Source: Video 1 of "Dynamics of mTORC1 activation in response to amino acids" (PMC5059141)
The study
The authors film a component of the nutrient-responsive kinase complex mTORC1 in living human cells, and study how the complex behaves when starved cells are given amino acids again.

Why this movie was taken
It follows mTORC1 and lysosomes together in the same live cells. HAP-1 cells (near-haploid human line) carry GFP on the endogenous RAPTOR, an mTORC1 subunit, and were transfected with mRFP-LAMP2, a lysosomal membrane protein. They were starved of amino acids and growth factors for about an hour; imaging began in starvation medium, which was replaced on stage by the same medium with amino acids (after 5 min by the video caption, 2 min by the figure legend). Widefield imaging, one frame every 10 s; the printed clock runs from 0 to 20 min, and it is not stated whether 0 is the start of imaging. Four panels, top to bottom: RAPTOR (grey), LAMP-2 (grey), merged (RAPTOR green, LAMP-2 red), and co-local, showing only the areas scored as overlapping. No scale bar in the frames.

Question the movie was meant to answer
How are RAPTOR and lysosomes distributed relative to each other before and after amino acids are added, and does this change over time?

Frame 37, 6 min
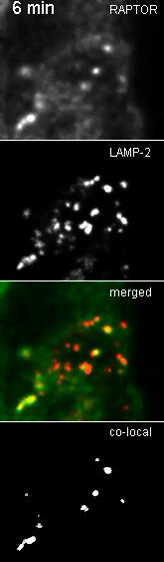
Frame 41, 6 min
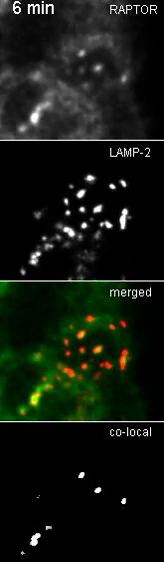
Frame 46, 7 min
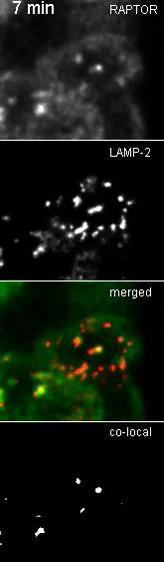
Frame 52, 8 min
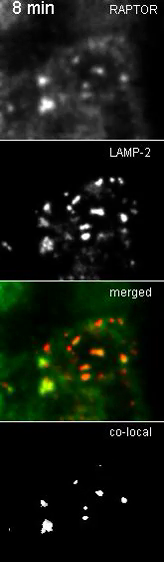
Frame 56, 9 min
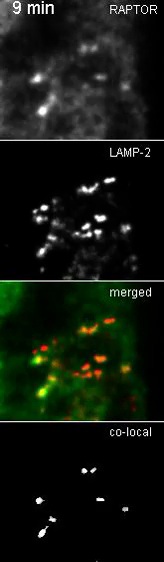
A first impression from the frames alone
A nearly fixed docking site over the nucleus outlasts the lysosome rearrangements through it. Seen: most sampled frames from 36 to 71 have a scored overlap at almost the same spot over the nucleus, with a short excursion toward the free edge around frames 64-65. Meanwhile LAMP2 bodies there join, hook, mass together, branch and separate. The notes treat these as successive events and do not point out that the place persists. Inference: one anchored, loaded lysosome, perhaps held at an ER, nuclear-envelope or microtubule-organising contact, may keep its mTORC1 while others visit. Alternatively, a local hub may repeatedly favour loading. If so, position and tethering, not only Rag state, could set how long docking lasts. The dim nuclear background also makes foci easier to score here, which could exaggerate persistence.

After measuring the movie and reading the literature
A nutrient-sensor-loaded lysosome parks briefly over the nucleus
In one filmed cell, one lysosome already carrying the growth-control protein RAPTOR sat almost still over the nucleus for about three minutes and then moved, so the suspected fixed docking site looks like one parked organelle and not a special place.

Two tests the idea needs cannot be run here: z position with ER or envelope markers, and proof that one organelle persists. The test that could be run on other cells, persistence over nuclei in Video 2, came out against a special site.

When starved HAP-1 cells receive amino acids, RAPTOR gathers on lysosomes. The first reader saw one overlap seemingly stay over the nucleus for six minutes and proposed an anchored lysosome or a local loading hub.

The place is real for half that time, in one cell. An overlap centroid sits within 5 px of one point in 17 of 17 frames 37-53 and 0 of the other 108. It jitters by about 0.6 px while the image drifts half a pixel or less. Its unbroken run is the longest in the movie, but with gaps allowed another place is occupied as often (16/36 against 15/36 at 4 px; 35/36 elsewhere at 12 px). In frames 54-71 it is never within 5 px.

The history argues against a hub. A loaded mass moves toward the site in frames 30-36 and appears to deliver the focus already loaded. LAMP2 bodies lay at the site in 14 frames outside 37-53, of which one scored as overlap, though some of those frames fall before or after peak loading. A touching second body looks poorly loaded, by eye only.

Other movies give related cases. In Video 4 an analogue-filled LAMP2 spot stays over the nucleus in frames 58-120, SD 2.7 x 1.0 px. Its RAPTOR signal rises from about 9-13 to 16-24 by frames 80-116, then is 11 at 120; its track is lost at frame 56 with a 17 px jump, so earlier identity is uncertain. The analogue itself sustains translocation, so this is not a matched repeat. In Video 2 two of 12 outlined nuclei carry tracks of 56-59 detections, but 10/226 tracks over nuclei against 100/2060 outside reach 17 frames (1/80 against 27/789 at the stricter threshold). Background detections make this a weak negative.

The passages read give population kinetics and no single-lysosome residence; Figs 4A and 6C show such foci without comment. ER contacts that restrict lysosome motility are published (PMC8316374).

I conclude that, in this cell, one loaded lysosome most likely parked for about three minutes. The cause of parking is unknown, and tethering setting docking time is unproven.

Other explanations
1. Fixed hub that repeatedly loads lysosomes: ~5%. Against: 1 of 14 LAMP2-occupied frames outside 37-53 scored; the loaded body appears to arrive loaded.
2. One anchored lysosome at one spot for 6 min: ~5%. Against: 0 of 18 frames 54-71 within 5 px. A ~2 px shift does not explain 8-18 px displacements.
3. Chance succession of lysosomes during 37-53: ~5%. Against: next-frame nearest LAMP2 peak is 1.0 px at the site (16 frames), 3.6-4.2 px in other classes and 2.2 px for 13 other loaded peaks over the nucleus. Plausible for 57-71.
4. End of the episode by loss of focus or a small shift at 54-58: ~15%; not excluded.
5. Dim nuclear background making scoring easier: may raise detection elsewhere, but the raw peak is 5-9 fold above its ring.
6. Selection: the site was chosen because it lasted, and the comparison inside this movie is post hoc. In Video 2, tracks >=17 frames are 10/226 over hand-outlined nuclei against 100/2060 outside at threshold 7, and 1/80 against 27/789 at threshold 10; median step 1.00 px in both, 40 s displacement 2.00 against 2.24 px. The low threshold has many pre-stimulus detections outside, so this is a weak negative.

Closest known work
Nearest opened: PMC8316374 (passages): SNX19 tethers endolysosomes to ER, restricts motility and keeps them perinuclear; tracks are classed confined (including static), free or directed. Same: parked endolysosomes. Differs: no RAPTOR in the passages read, tracks of 20 s to 1 min.
PMC5059141 (source, opened): same cells and movies, population kinetics only.
PMC12864862 (opened, passages): ER protein AREL1; states perinuclear lysosomes are less mobile. No mTORC1 docking time in the passages read.
PMC12849086 and PMC7078236 (abstract openings only): lysosome position affects mTORC1 signalling, not single-lysosome RAPTOR retention.
PMC9034247 (known from a reference list, lysosome transport decreases in the perinuclear region; not in the open collection).
Left as new: one example of a RAPTOR-loaded lysosome staying loaded while parked for ~3 min.

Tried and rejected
Persistence at a fixed spot to frame 71. Drift as the cause of apparent fixity (a first attempt stopped on a software error). First Video 2 detection threshold missed visible foci; the next automatic mask called 55% of the area nuclear, so static hand-drawn ellipses were used. With that poor mask the longest Video 2 track was a focus over nucleus 1 (frames 119-197, longest outside 40 frames); it begins outside the window of the final comparison. Concanamycin panel as negative control: bright cell edges gave false tracks. Nuclear mTORC1 (PMC7705703, abstract opening only): unlikely for this focus, which carries LAMP2 throughout. Not run: RAPTOR/LAMP2 ratio of the touching body; z position; any test of tethering.

